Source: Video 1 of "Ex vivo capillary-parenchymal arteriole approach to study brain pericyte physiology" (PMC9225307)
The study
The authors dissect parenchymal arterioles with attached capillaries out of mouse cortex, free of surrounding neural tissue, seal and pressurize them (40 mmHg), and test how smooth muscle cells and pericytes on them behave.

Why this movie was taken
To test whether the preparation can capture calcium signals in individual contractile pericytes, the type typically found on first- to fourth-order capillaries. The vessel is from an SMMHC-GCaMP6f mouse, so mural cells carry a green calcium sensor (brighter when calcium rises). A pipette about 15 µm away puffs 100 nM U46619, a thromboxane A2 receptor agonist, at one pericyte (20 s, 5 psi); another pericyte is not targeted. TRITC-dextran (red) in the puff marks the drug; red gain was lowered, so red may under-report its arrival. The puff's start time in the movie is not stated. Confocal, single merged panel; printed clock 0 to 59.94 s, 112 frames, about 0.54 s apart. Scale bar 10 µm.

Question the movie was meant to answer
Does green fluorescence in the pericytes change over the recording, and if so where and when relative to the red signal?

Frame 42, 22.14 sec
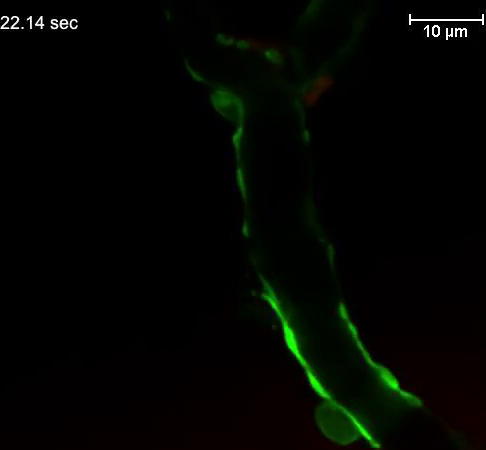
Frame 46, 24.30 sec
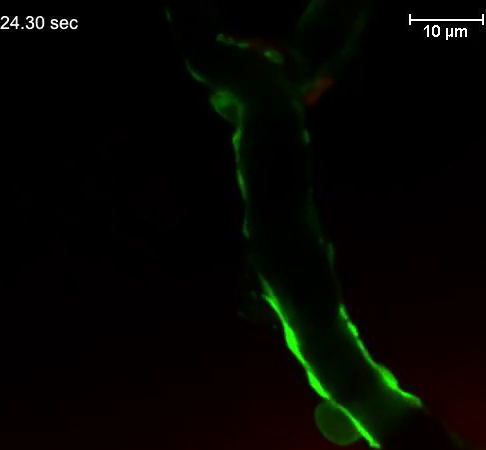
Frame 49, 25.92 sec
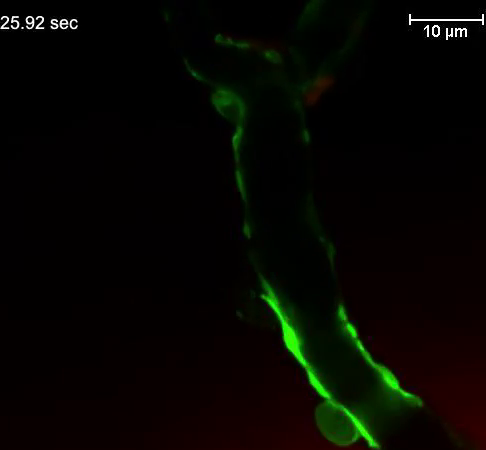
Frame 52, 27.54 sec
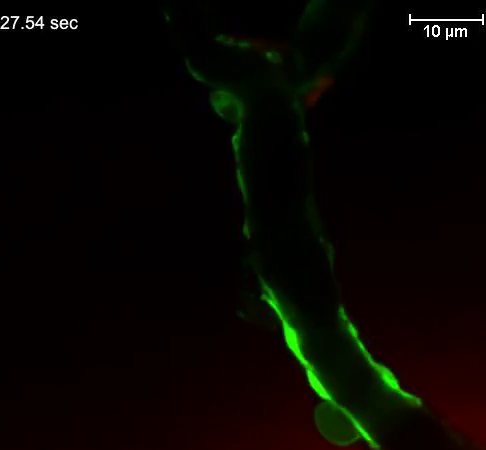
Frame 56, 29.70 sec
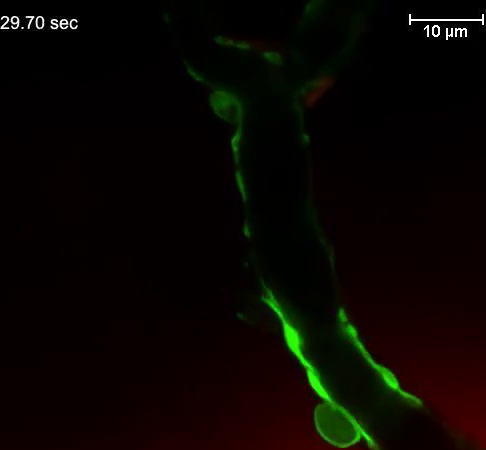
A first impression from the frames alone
Strong on-off hysteresis: calcium rises at barely detectable haze but is nearly gone with most of the haze still present. The processes rise strongly at 20-22 s, when the haze is just becoming visible. From about 38 s calcium falls as soon as the haze stops rising, and by 43.7 s most sites are only 10-25% above rest while the haze is still near two-thirds of its peak. The same or a stronger visible haze therefore goes with a large signal on the way up and a small one on the way down. U46619 is a stable thromboxane mimetic whose constrictions in larger vessels are generally long-lasting, so such prompt recovery is notable. Receptor desensitization, store depletion or poor tracking of U46619 by dextran could explain it. So could a response partly to the jet itself (pressure, shear or wall displacement), which would stop when the puff stops. The simultaneous recoil of the vessel at 37.8-38.9 s makes that last explanation worth testing.

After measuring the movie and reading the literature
Pericyte calcium switches off before the dye clears
One brain pericyte puffed with a constricting drug lights up with calcium as soon as the puff's dye is detectable and dims while much of the dye remains, most simply because large dye molecules move more slowly than the small drug, although this movie cannot rule out an effect of the puff's flow.

First, what could not be done: the movie has no vehicle puff, no drug measurement and no repeat, and the one other movie only replays this recording. So cause is untested.

What is seen is real, in one puff of one cell. Calcium is higher on the rise than on the fall at equal dextran in 6 of 6 regions of the targeted pericyte, at 4 of 4 dextran levels, including a soma patch that neither saturates nor moves appreciably. The one unstimulated pericyte shows no rise. Process calcium starts at 18.9-20.0 s, as dextran becomes detectable. At about 43.7 s, 17-38% of the calcium increase remains against 55-76% of the dextran. The reader's "10-25% above rest" holds in only 2 of 6 regions.

The most likely reason is ordinary. The dye rides on a 150 kDa dextran, while U46619 weighs a few hundred daltons, so the dye should be slow to arrive and slow to leave. Smoothing the dextran trace cannot reproduce calcium, but a molecule assumed to diffuse ten times faster does well (r 0.94-0.96 across four dextran zones, against 0.82-0.84 for raw dextran). Lowered red gain, which the authors state, and clipping of red to zero hide early drug.

Several results weaken this account. A square "jet on" signal with a few seconds of smoothing fits equally well (0.94-0.96), so timing does not separate drug from jet. The corner-zone model predicts 83% of peak drug at 40 s, where calcium is at 48%. Three of four zones place the puff start after calcium had begun, and fitted puff length varies from 17.1 to 20.4 s.

Other evidence favours drug over jet. The wall shows no step at puff onset; the vessel narrows gradually from about 66 to 47 px and reopens to about 61 px within some 1.6 s, like a constriction letting go. In the paper, bath drug without a jet constricts capillaries similarly (n=5 and n=4), and the representative bath trace holds for three minutes, which also argues against desensitization. These are diameters, not calcium. Vehicle puffs in a related paper did nothing, but in vivo and briefly.

The source already plots this cell's rise and fall (Fig. 5b,c) and invokes clearance for slower bath recovery. What remains is a caution from one cell: dextran should not be read as the drug's clock. A small dye and a vehicle puff would settle it.

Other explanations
1. Jet mechanics: about 10% as main driver, about 25% as some contributor. For: square jet fits as well as fast drug; calcium and wall change within about 1 s of dextran turnover; no vehicle puff found in the source. Against: no wall step at onset (pinch width 66-67 px in frames 35-45; landmarks 0-0.7 px in frames 34-41), while narrowing builds gradually to 46.6 px at 37.3 s and reopens to about 61 px by 38.9 s, which looks like a constriction letting go. Bath U46619 constricts equally without a jet (n=5 vs n=4 preparations), but that is diameter, not calcium. aCSF puffs in PMC8414797 had no effect on flux (n=9) or arteriole diameter (n=6), but were in vivo, brief, and not pericyte calcium. Shear without displacement is not excluded.
2. Fast off-signalling or a steep dose response while drug is still high: about 10%. For: calcium at 40 s falls faster than the corner-zone model. Against: other zones predict 0.31-0.51 there, bracketing the measured 0.48.
3. Desensitization: about 5%. Against: calcium climbs to 34-37 s; the bath trace holds 3 min; a second puff works in the trace shown (one representative trace each).
4. Store depletion or the last wave simply ending: about 7%. For: soma swings between about 1.2 and 2.2. Against: late waves are as large as early ones and all regions fall.
5. Motion, focus or saturation: about 3% as cause. Against: soma patch.

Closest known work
Nearest opened paper: PMC9225307, the source. Same: the calcium rise and fast fall of this cell, fast recovery of diameter after local puffs, clearance as the reason bath recovery is slower, and a red-gain caveat at onset. Left as new: only the measured mismatch between calcium and dextran on the falling side, in one cell.
PMC8414797 (opened, passages): CaPA puffs at ~5 psi for 20 s; TRITC 150 kDa dextran used in vivo; aCSF vehicle without effect on flux or diameter; no pericyte calcium.
PMC8294852 (opened, passages): U46619 100 nM raises pericyte calcium in slices; cytoplasmic changes recover after >30 min washout; no tracer comparison.
PMC9057602 (opened, passages): U46619 constricts capillaries at pericytes by about 20%; no tracer comparison.
PMC11706670, PMC13345136, PMC13671071 (opened, passages): related puff or pericyte work, no tracer-versus-calcium kinetics in the passages read.
PMC7604512 could not be opened.

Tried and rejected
Using the time course to decide between jet and drug: failed, both fit equally. Jet push as the cause of the 'recoil': not supported, no matching onset step. Saturation or motion as the cause of the loop: rejected with the soma patch. Calcium as smoothed dextran: rejected in 6 of 6 regions. Simple exponential fit to the dextran fall: unphysical negative offset, not used. One-compartment fit to calcium gave a puff of 18.3-36.5 s, not taken literally because calcium is wave-like. My first claim that the diffusion fit recovers the stated 20 s came from one zone; over four zones it is 17.1-20.4 s. One script failed on indexing and was rerun.

